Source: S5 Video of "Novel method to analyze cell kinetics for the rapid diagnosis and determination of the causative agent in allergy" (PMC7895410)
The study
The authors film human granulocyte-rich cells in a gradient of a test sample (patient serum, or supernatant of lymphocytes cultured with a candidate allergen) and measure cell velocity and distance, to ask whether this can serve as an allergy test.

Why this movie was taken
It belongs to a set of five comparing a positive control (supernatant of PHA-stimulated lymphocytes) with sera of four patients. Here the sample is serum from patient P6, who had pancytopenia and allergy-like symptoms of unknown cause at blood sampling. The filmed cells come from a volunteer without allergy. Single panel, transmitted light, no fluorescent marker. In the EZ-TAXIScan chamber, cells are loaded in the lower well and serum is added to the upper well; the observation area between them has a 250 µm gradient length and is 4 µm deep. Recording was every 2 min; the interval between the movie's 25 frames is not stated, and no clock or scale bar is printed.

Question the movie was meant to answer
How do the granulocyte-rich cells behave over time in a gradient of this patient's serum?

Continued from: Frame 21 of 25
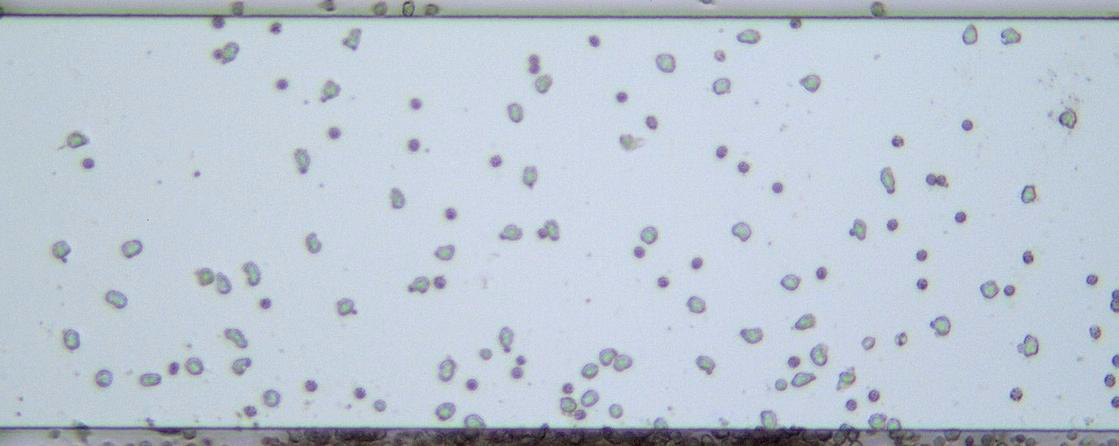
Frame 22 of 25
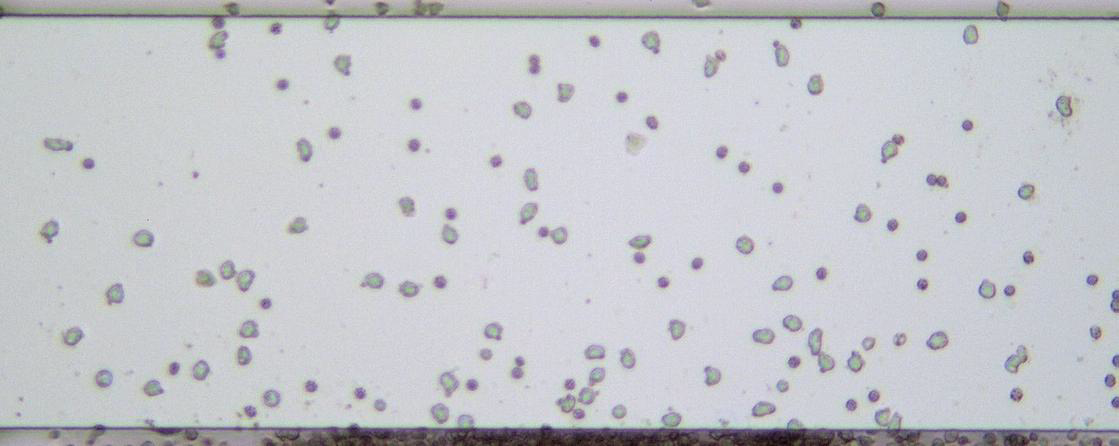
The granulocytes still climb toward the serum while others lose ground, so recruitment continues with noisy steering. One more cell has probably entered the serum well after about 17 µm, and another moved about 16 µm to reach its edge. In mid-gap, one cell probably gained 18 µm almost straight, and another moved about 16 µm diagonally with its knobbed uropod trailing.

Beside that cell, a granulocyte that had touched an erythrocyte lost its knob on the far side and shifted about 6 µm away, with a small projection now on the erythrocyte's side. This looks like a front–rear switch, perhaps prompted by contact, though spontaneous repolarisation is equally possible.

Near the serum edge, one cell probably moved sideways and back about 10 µm with its knob facing the serum; another deeper in the gap may have retreated about 15 µm. The granulocyte that had begun to fade is now paler and broader and has hardly moved, so it may be spreading into a thin sheet or failing. The two round cells near the loading well remain still, as do nearly all erythrocytes.

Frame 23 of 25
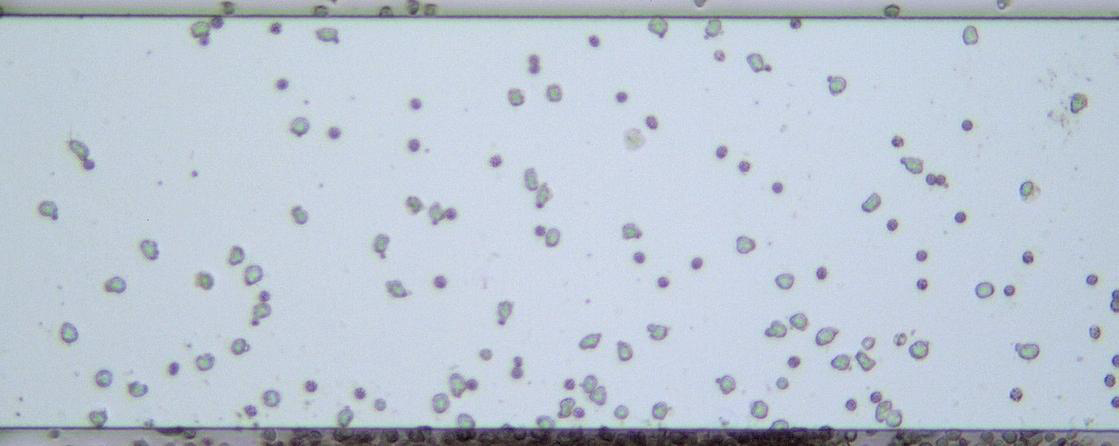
The granulocytes keep a serumward bias, and cells that re-form a rear toward the loading well advance well. One more has probably entered the serum well; another gained about 18 µm to near its edge, and a third about 24 µm to the edge, leaving behind an erythrocyte that stayed put. A mid-gap cell whose knobbed uropod had pointed sideways swung it toward the loading well and gained about 23 µm, as expected once front and rear realign with the gradient.

Other cells lost direction: one beside an erythrocyte crawled off sideways and back about 9 µm, with its rear pointing at it, and another near the serum edge moved mostly sideways. The far-left cell has probably returned to its erythrocyte again. Near the serum edge, a granulocyte probably towed an erythrocyte about 12 µm while the neighbouring one stayed still.

The broadened cell is still pale, grainy and almost immobile, so loss of viability is as plausible as the spreading I suggested. The two round cells remain still.

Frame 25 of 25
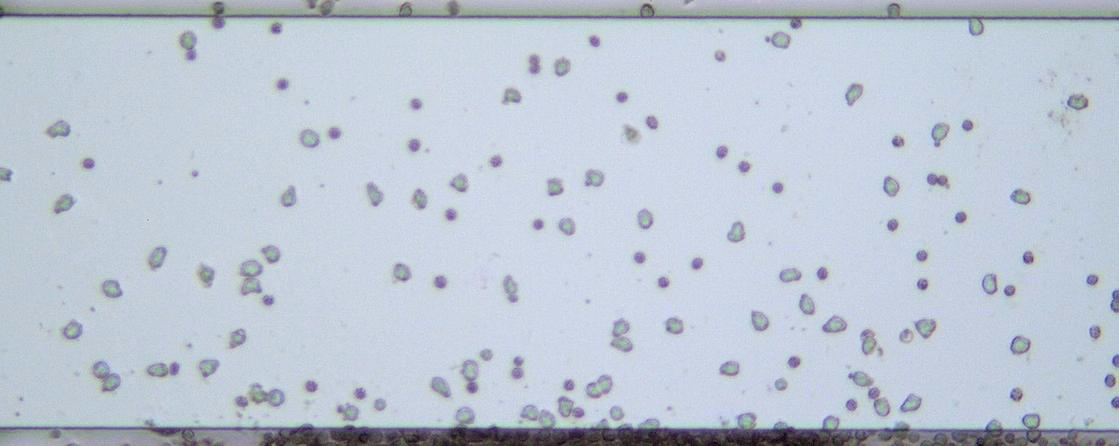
The granulocytes end the movie still delivering cells to the serum well, though slowly: three more have probably entered, while most others gain only 2–3 µm per step and keep re-steering. The exceptions have clear directions. A mid-gap cell with a trailing uropod probably gained about 17 and then 13 µm, and another left its erythrocyte in place and gained about 18 µm. The far-left cell has left its erythrocyte yet again, gaining about 13 µm.

At the serum edge, the granulocyte that towed an erythrocyte has backed off about 8 µm with it still attached, so some contacts last longer than the brief pushes I described.

The pale, immobile cell has shrunk into a small, irregular remnant, which favours death over spreading. The two round cells near the loading well measure about 12 µm, clearly larger than the 7 µm erythrocytes, so they are probably granulocytes that never polarised. One has now shifted about 6 µm, but only once a migrating granulocyte was pressed against it, so this looks passive.

This serum supports sustained, noisy serumward migration, but without a control here, its chemoattractant and any link to allergy remain open.

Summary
Granulocytes sense soluble attractants through G-protein-coupled receptors, extend an actin-rich front and pull in a myosin-contracted rear, or uropod. In frame 1 most of the donor's cells were still packed at the loading edge. By frame 3 about 25 were in the near part of the gap, and by frame 6 about 45–50. The number then levelled off at about 60–70 from frame 8, while the mean depth of the crowd kept rising until about frame 22. The fastest cell reached the serum edge by frame 9, and a second wave crossed around frame 13. About 13 cells visibly entered the serum well by frame 25, with some identities uncertain. If frames are 2 min apart, the first crossing took about 16 min and the movie lasts 48 min. The set's legend mentions migration for up to 4 h, and 25 frames over 4 h would make these times five times longer. Most erythrocytes held position, so the granulocytes crawled rather than drifted. Two round, granulocyte-sized cells near the loading well never crawled.

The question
Partly answered. In this serum gradient, many healthy-donor granulocytes leave the well, polarise and crawl serumward. The typical step was about 14 µm per frame up to frame 13, with a few of 35–50 µm, and 84–88% of tracked steps led serumward. By frames 21–25 the typical step was about 8 µm and the mean serumward gain about 2 µm. Chemotaxis fits the early bias, but cells starting on one side would also spread by persistent random motility. In the companion movies, PHA supernatant and P3 serum draw far more cells across and P5 serum clearly more. P4 serum and the no-allergen lymphocyte supernatant end with about as few cells in the far well as P6. Cell loads and donors may differ, and no buffer or healthy-serum movie is available, so this cannot show that P6's serum is unusually attractive, identify an attractant or diagnose allergy.

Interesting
Migration weakened with time: steps shortened and became less serumward throughout the gap, not only near the serum. The same slowing occurs with P4 and P5 sera, so it is probably general to the assay: a decaying gradient, receptor desensitisation or tiring cells. I am confident of the decline, not its cause. A fluorescent tracer or fresh serum added midway would separate these.

Some granulocytes pushed or towed erythrocytes, once keeping one attached while retreating (frames 23–25). Several pushed erythrocytes sprang back when released (frames 9–10 and 13–14), as if lightly anchored, while others stayed where they were left. Confinement in 4 µm explains pushing; adhesion through serum complement or antibody is only a guess. Heat-inactivated or IgG-depleted serum and integrin or complement-receptor blockade would test it.

Responses differed strongly: fast crossers, laggards, two round non-responders, and one cell that stopped, paled from frame 21 and shrank to a remnant, probably dying. Neutrophil–eosinophil differences, receptor levels or viability could contribute. Live CD16 and Siglec-8 labelling with a viability dye would test it.

